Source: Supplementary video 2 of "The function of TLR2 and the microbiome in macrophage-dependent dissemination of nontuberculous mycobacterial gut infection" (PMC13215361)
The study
The authors infect zebrafish larvae, wild type or tlr2 mutant, germ-free or colonised by microbes, with Mycobacterium avium (MAC 101) or M. marinum (Mma20), by immersion or by injection into the gut, and examine bacteria, gene expression and macrophages.

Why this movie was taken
It documents the automated injection system. It is a screen recording of the control software, with a colour transmitted-light microscope view of a larva in the centre, buttons around it, and a box at top right giving the current command (for example "Move Z +0.010 mm" or "inject 770hPa, 60ms"). In the paper, larvae are injected under anaesthesia at 4 days post fertilization; the needle is passed through the gut wall, aimed at the anterior bulb of the gut lumen, and delivers 1 nl. Phenol red dye was used to check injections; the legend does not say whether it is present here. Genotype, microbial condition, bacterial strain, scale and frame interval are not given. No fluorescence is shown.

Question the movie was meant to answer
How does the robotic injection proceed, and where does the injected fluid go?

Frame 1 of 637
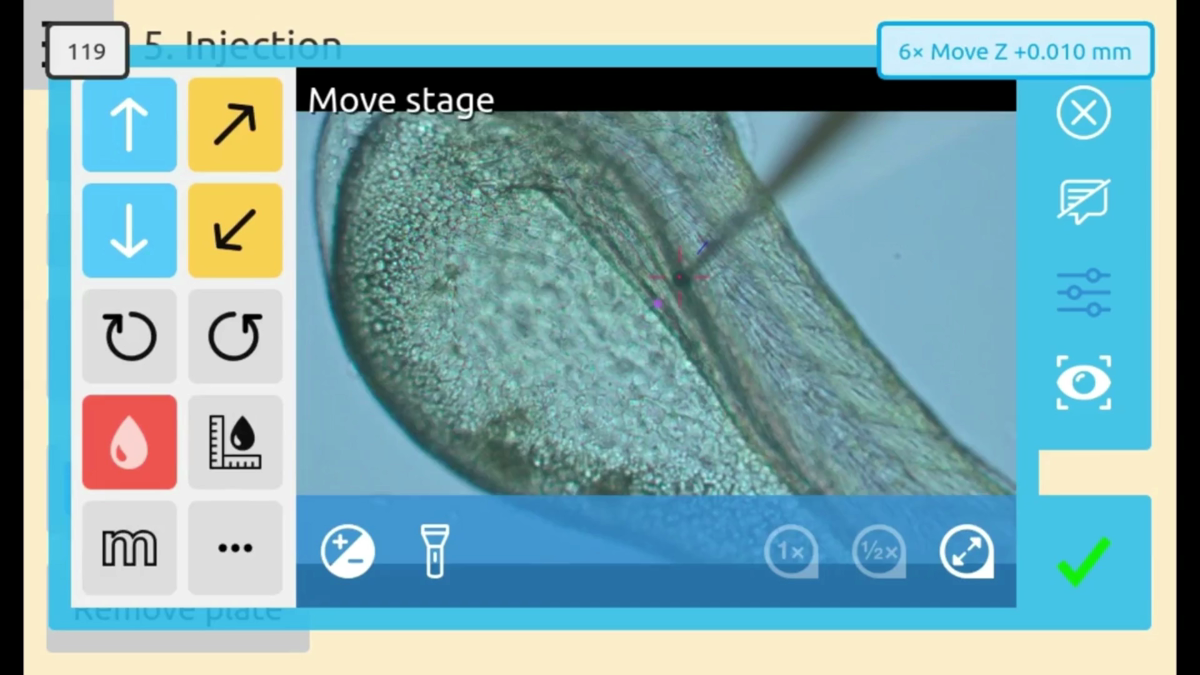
The system is the intestine of a live zebrafish larva, a thin epithelial tube between the yolk and the trunk muscle. In larvae of this age, enterocytes joined by tight junctions separate the lumen and its microbes from the body, peristalsis moves contents along, and macrophages in surrounding tissue respond to bacteria that breach the wall. Tlr2 senses mycobacterial lipoproteins, so the study asks how this sensor and the resident microbes shape infection. Injection bypasses swallowing and should place a defined dose in the lumen, at the cost of a small puncture in the gut wall.

Here the yolk, packed with granular nutrient stores, is still large, and the obliquely striated trunk muscle runs beside it. The gut probably lies within the dark-edged band between them. The needle reaches in from the dorsal side, its blurred shaft crossing the trunk and its dark tip meeting the targeting cross at that band. The command box reports six small Z steps, so the larva has probably just been aligned in depth. This projection cannot show whether the tip is above the body, in muscle or already in the lumen. No spreading fluid or gut distension is evident, so this serves as the pre-injection reference.

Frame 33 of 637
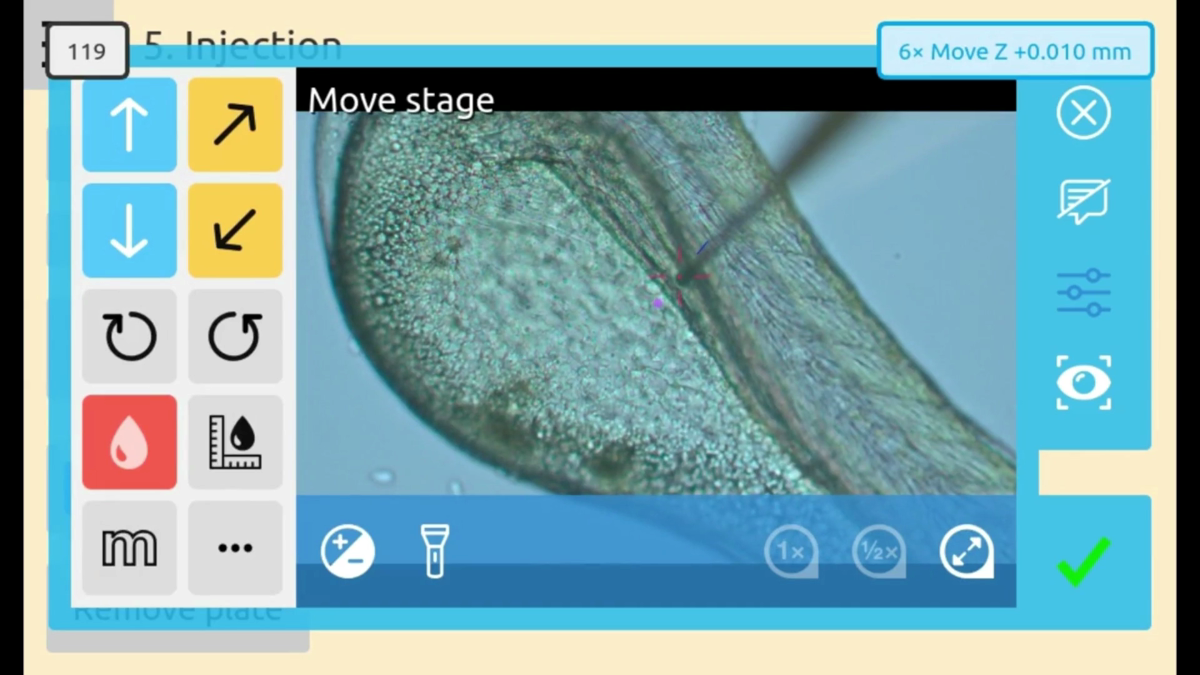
The larva is still being positioned, and its gut shows no response yet. The whole body shifts headward as one unit, in a single early step, and then stays put. Yolk, pigmented patches and trunk move together with no local bending, so this is passive carriage by the stage rather than swimming or peristalsis, as expected under anaesthesia. The shift brings the yolk-side margin of the presumed gut band closer to the needle tip, which changes which tissue layer a puncture would meet first.

The same jump changes the depth slightly: the shaft is better defined where it crosses the trunk, so tip and larva are probably nearer the same depth, while the yolk keeps about the same fineness of detail. No further depth command is reported, so the image then simply settles. The tissue around the tip shows no dimpling, the band does not widen and no fluid spreads, so entry into the lumen remains unproven.

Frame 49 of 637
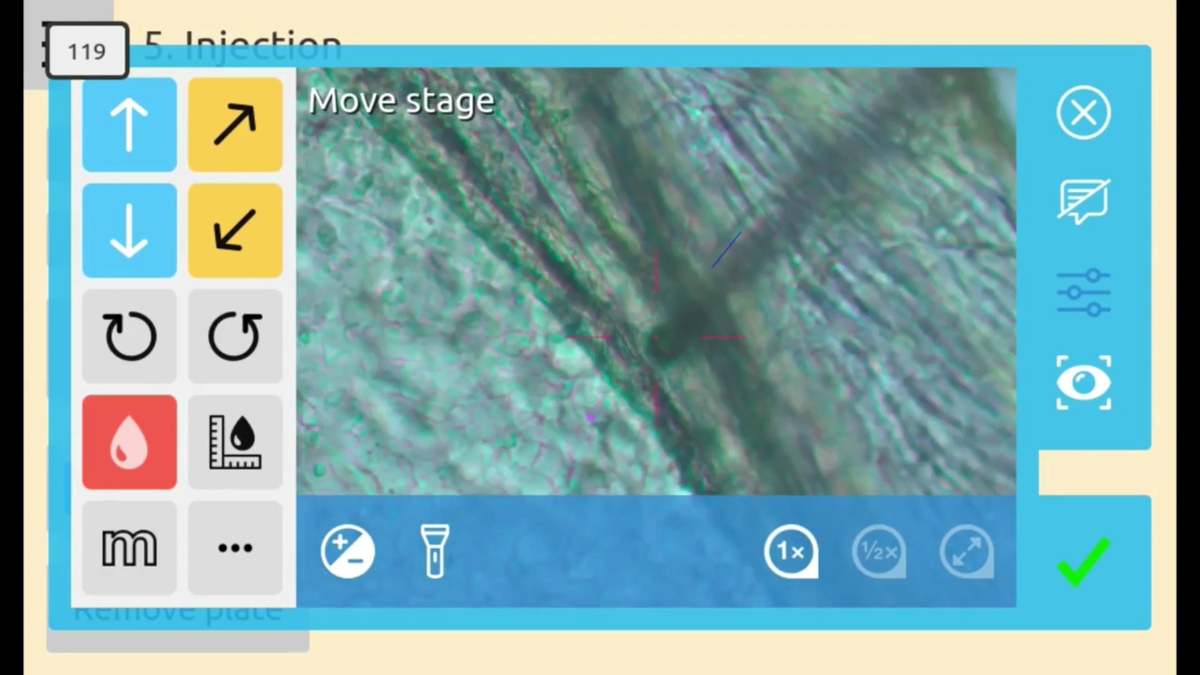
The larva does not visibly respond in this interval: the view is enlarged in two steps, so the wider-looking gut region is magnification, not distension. Yolk, presumed gut band and muscle keep their arrangement around the tip. The lack of a twitch fits anaesthesia, but the lack of a gut wave says little over so short a stretch, because slow waves in the distal gut continue at 4 days in tricaine-treated larvae at only about 1.4 per minute (PMC8821699).

The enlargement resolves the band into several layers between yolk and muscle. Thin, dark-edged strands follow the yolk margin and fan apart at one end, and a broader dark stripe runs beside the muscle. The strands may be folded gut epithelium and its coverings, with the lumen between them, but transmitted light cannot assign each line. The tip ends among these layers as a rounded dark knob.

The tip has a fairly crisp rim while the shaft stays blurred over sharp muscle fibres, which fits a needle sloping down toward the focal plane. This refines my earlier depth reading: the tip may be near the gut's depth, but most of the shaft is not. Without indentation or released fluid, puncture remains unproven.

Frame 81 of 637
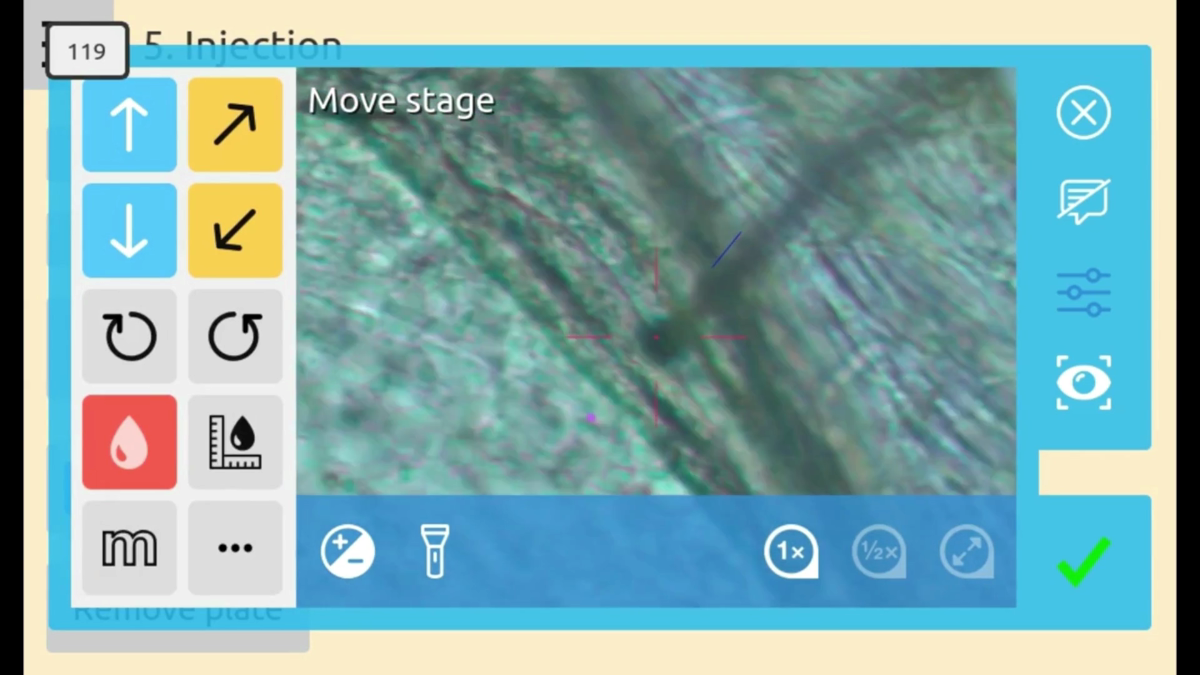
The larva is being moved and refocused; its tissues show no active response. After a still phase, the granular yolk and layered gut region slide together past the fixed tip and blur, then sharpen with a different set of structures in view. That coordinated loss and return fits a passive change in depth better than contraction or peristalsis.

The new plane replaces much of the yolk granularity with fine streaks, probably from its thin covering tissues. A thin, winding strand runs between yolk margin and tip; it could be an epithelial border or a vessel wall. The presumed gut band looks broader, with the tip farther from the yolk margin. The slide itself carries the margin away from the tip, and a different depth of a curved body can add apparent width, so no filling is needed to explain it.

While the tissues were most blurred, the needle shaft stayed comparatively distinct, so the two were at different depths. This weakens my suggestion that the tip was near the gut's depth. Tissue passing the tip without visible tenting or drag also argues against a needle anchored in the gut wall; no fluid release is visible.

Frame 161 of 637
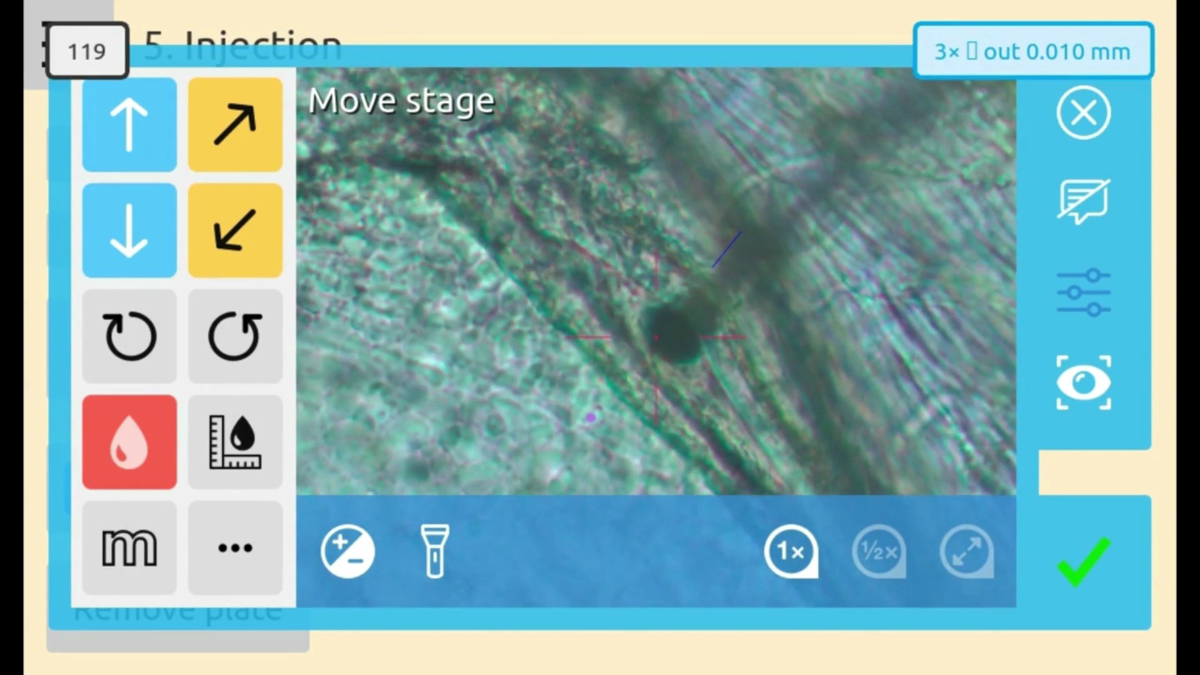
The larva is now carried onto the needle and partly back again, and its tissues move as one block. Several stage moves first bring a finely wrinkled zone, probably folded epithelium of the anterior gut, alongside the dark knob, and refocusing sharpens both.

During four "in" steps, yolk, gut layers and muscle all slide by the same amount along the shaft's line, so the gut's shift toward the needle base is carriage of the whole body rather than local stretching. The knob rides with the tissue instead of staying at the target mark. It may therefore mark where the needle meets the body surface, such as dimpled skin or a liquid film, rather than the end of the glass. A pale, faintly tinted streak appears at the target mark beyond the knob and lasts until the "out" steps, when it fades. The simplest reading is the needle's own end, filled with fluid and briefly in view; light bent by compressed tissue is another.

After three "out" steps the knob is round again and most layers look as before, although the body has moved only part of the way back. Nothing remains or spreads in the tissue, so this is not evidence of injected fluid, and lumen entry is still unproven.

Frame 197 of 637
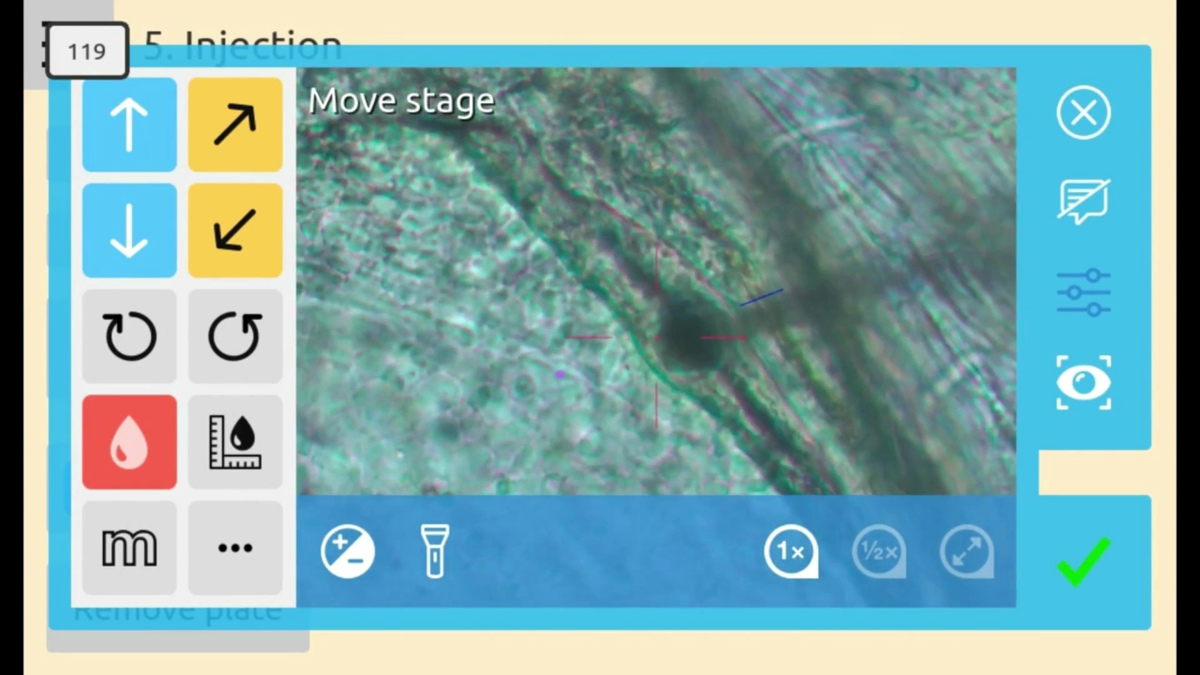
The larva remains passive while the needle's angle of approach changes, and the needle is probably lifted clear of the surface during the change. The shaft swings across the trunk in several moves, and with them the yolk, gut layers and muscle slide together by equal amounts, as if carried by the stage. No muscle fibres are dragged or bent locally. A shaft threaded through muscle would be expected to pull on it, so most of the shaft probably lies outside the body.

Late in the interval the dark knob fades almost completely while the tissue stays recognisable, then returns dark and rounded. A tip held in the gut wall should not vanish and reappear without tugging it, so this favours contact that was broken and remade at or above the surface.

The knob now lies against the yolk-side border of the presumed gut band. That border curves locally around it, which could mean elastic tissue is being indented. The knob's rim softens and the yolk texture changes too, so an altered depth could give the same appearance.

If the gut lumen is the central part of the band, this alignment risks aiming too close to the yolk. No fluid spreads and the band does not swell, so puncture and delivery remain unproven.

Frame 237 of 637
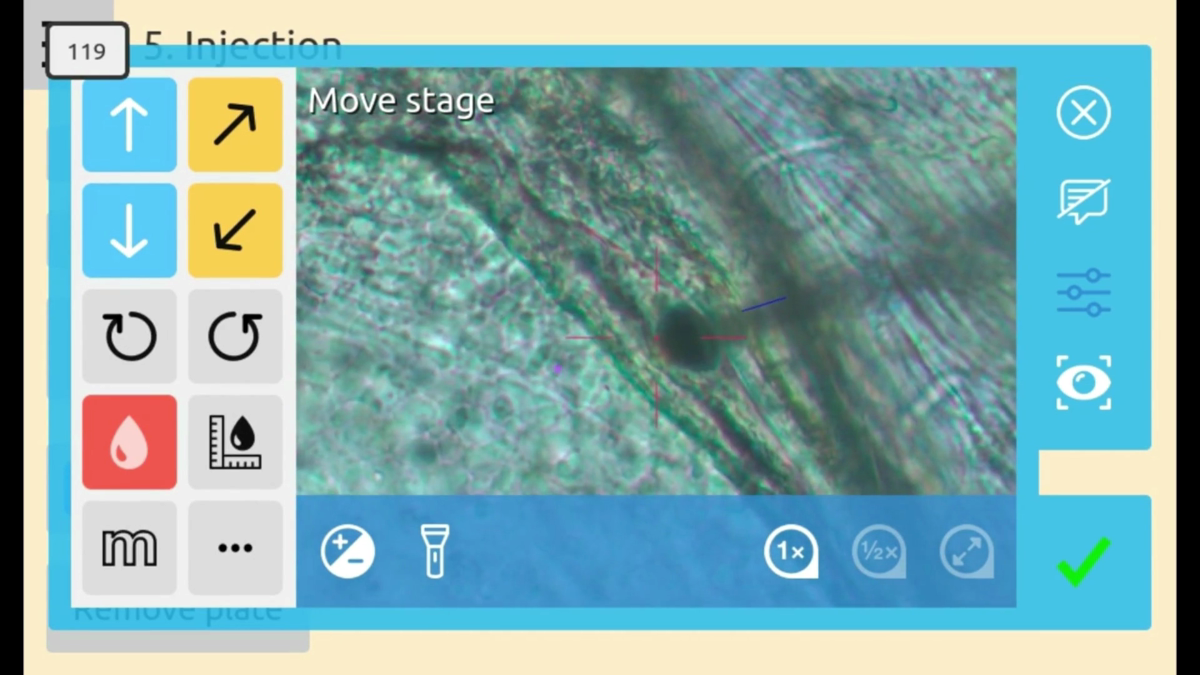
The gut is repositioned under the needle and shows no active response. In one quick step, yolk, gut layers and muscle shift slightly toward the yolk side past the fixed tip, then hold still. The tip now lies over the middle of the presumed gut band, with intact-looking layers between it and the yolk. This eases my concern about aiming too close to the yolk, and it suits a lumen target if the lumen is central here.

The yolk-side border no longer curves around the tip but runs nearly straight. A fixed anatomical bulge should have travelled with the tissue, so its loss fits elastic recoil after light contact, although the tip's blurred edge could have mimicked the bend. The tip's rim also sharpens, suggesting a small change in its depth relative to the focal plane.

The yolk and wrinkled gut layers then stay still, with no visible peristalsis, spreading fluid or swelling. The tip could still be above the gut rather than inside it.

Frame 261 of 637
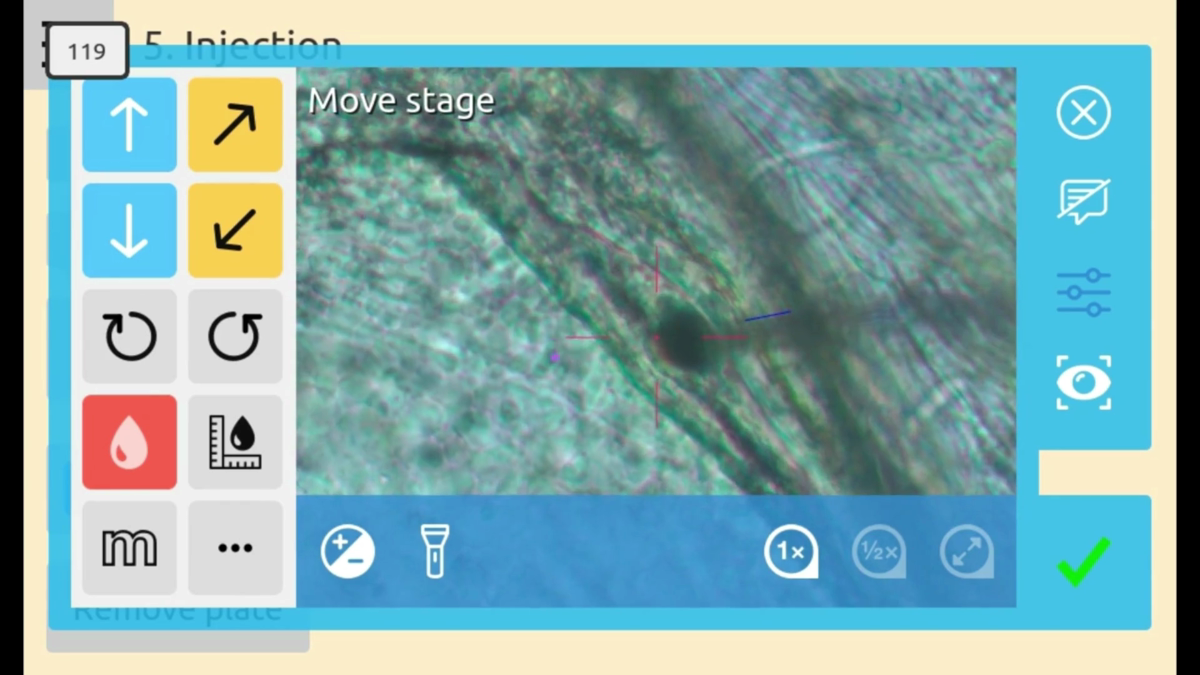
The larva's gut stays quiet while the needle is re-angled once more. In one early step the shaft swings across the trunk around a nearly fixed tip, and the muscle fibres keep their spacing and direction, including those the shaft has just uncovered. This repeats the earlier evidence that the shaft lies mostly outside the muscle. It says less about the tip, because a pivot at that point would pull little on the gut wall even if the tip were touching it.

The yolk's coarse granules give way to finer streaks over the same step, while its margin and the gut layers hold their position. The focal plane has probably moved slightly, perhaps toward the yolk's thin cellular covering; yolk contents would not reorganise so abruptly.

After that the tissues hold still, with no peristaltic wave, widening of the presumed gut band or spreading fluid. The tip remains over the band, so the target is unchanged and puncture is still unproven.

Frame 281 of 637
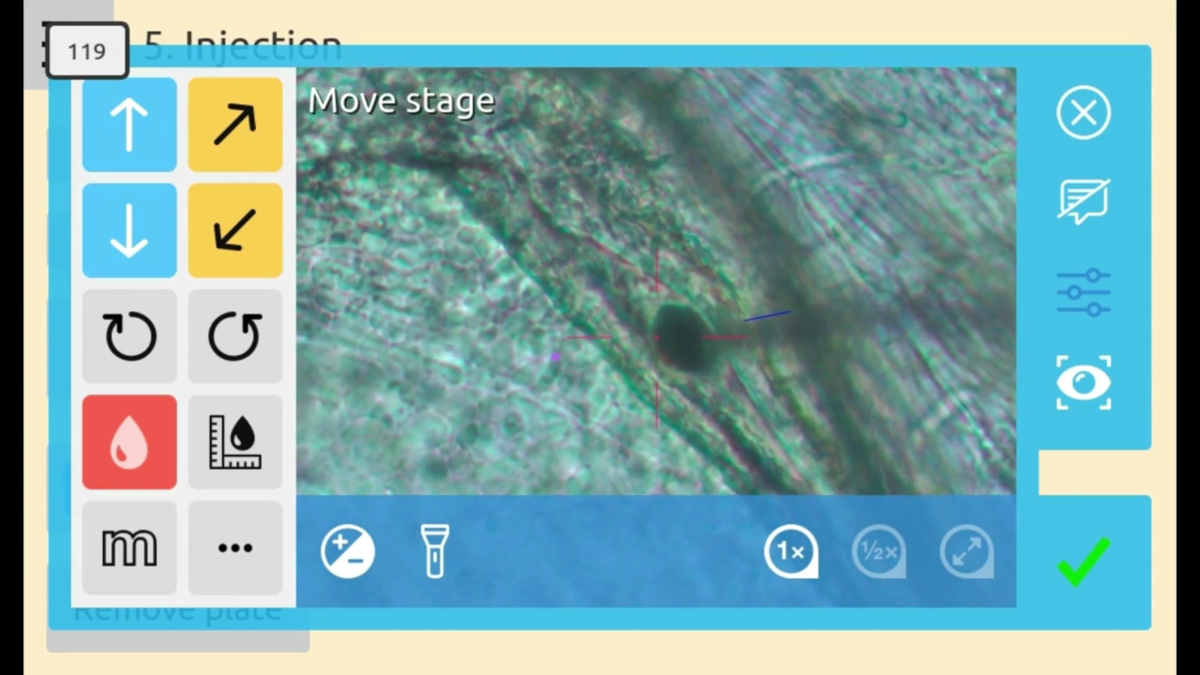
The larva is nudged along its own length by the stage, mostly in one early step, and its gut shows no response. Yolk margin, the winding strand beside it, wrinkled gut layers and muscle all slide by the same small amount and keep their spacing, so this is carriage rather than contraction. The dark knob stays near the target mark over the middle of the presumed gut band, and the tissue passes it without visible tenting or drag, which argues against a needle anchored in the wall.

Anaesthesia probably accounts for the lack of twitching. The absence of a peristaltic wave is weaker evidence, because the frame interval is unknown and a slow or infrequent wave could be missed.

The yolk regains fine, rounded, closely packed outlines after the step. Yolk contents would not rearrange this way, so the image is simply resolving existing structure. Part of the yolk change I attributed to a new focal plane in the last note may therefore have been temporary loss of image detail. No fluid spreads and the band does not widen, so nothing here indicates puncture or filling.

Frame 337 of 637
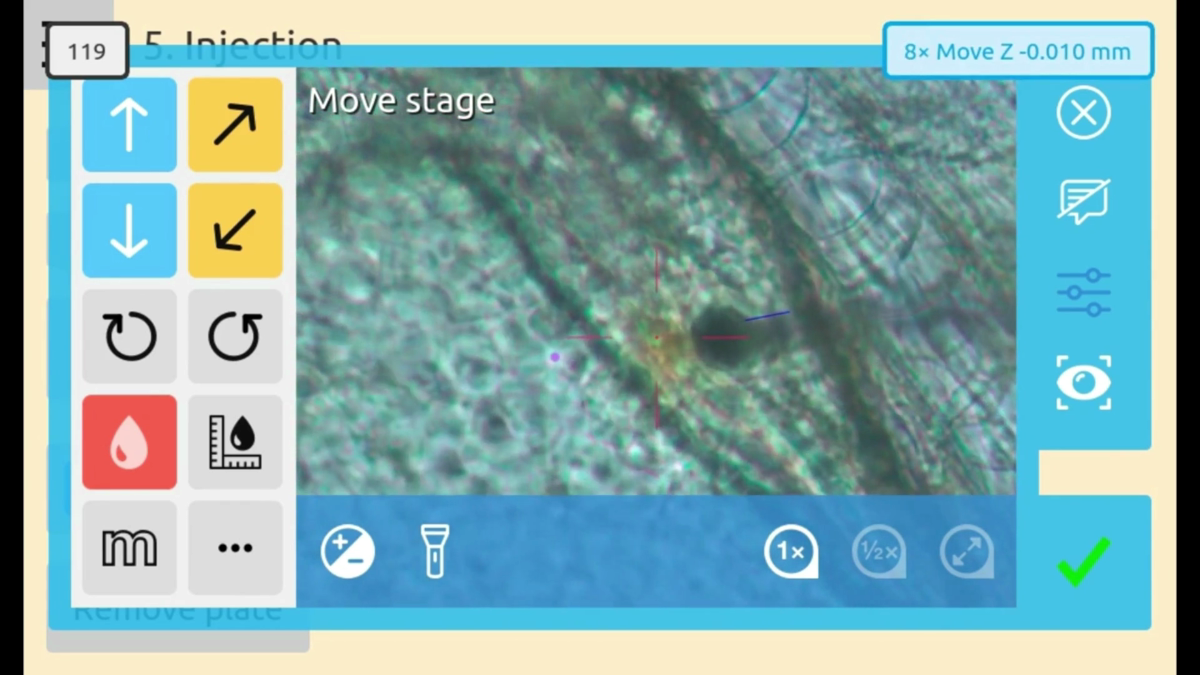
The larva's gut region is now viewed at a different depth. After a few small stage nudges that move all tissues together, eight rapid Z steps (nominally 80 µm) replace the wrinkled layers with a broader, coarsely granular band between the yolk margin and muscle. Yolk outlines become larger and rounder at the same time, so the apparent widening reflects another section through a curved body, not filling.

A diffuse, tinted patch emerges at the target mark, between the dark knob and the yolk margin, and strengthens with each of the last steps. It lies where the faintly tinted streak showed during the earlier "in" steps, so the needle's own fluid-filled end, still out of focus, is the leading explanation. Dye already deposited or leaking, bile-stained gut contents or a pigment cell would also be tinted. No injection command appears here, so this is not proof of delivery.

The knob slides toward the muscle although the tissues hardly move sideways. It therefore behaves like neither fixed tissue nor a fixed glass end; the place where the sloping shaft crosses a rising surface, skin or liquid, would slide this way. The shaft largely fades. Without tenting or drag, lumen entry remains uncertain.

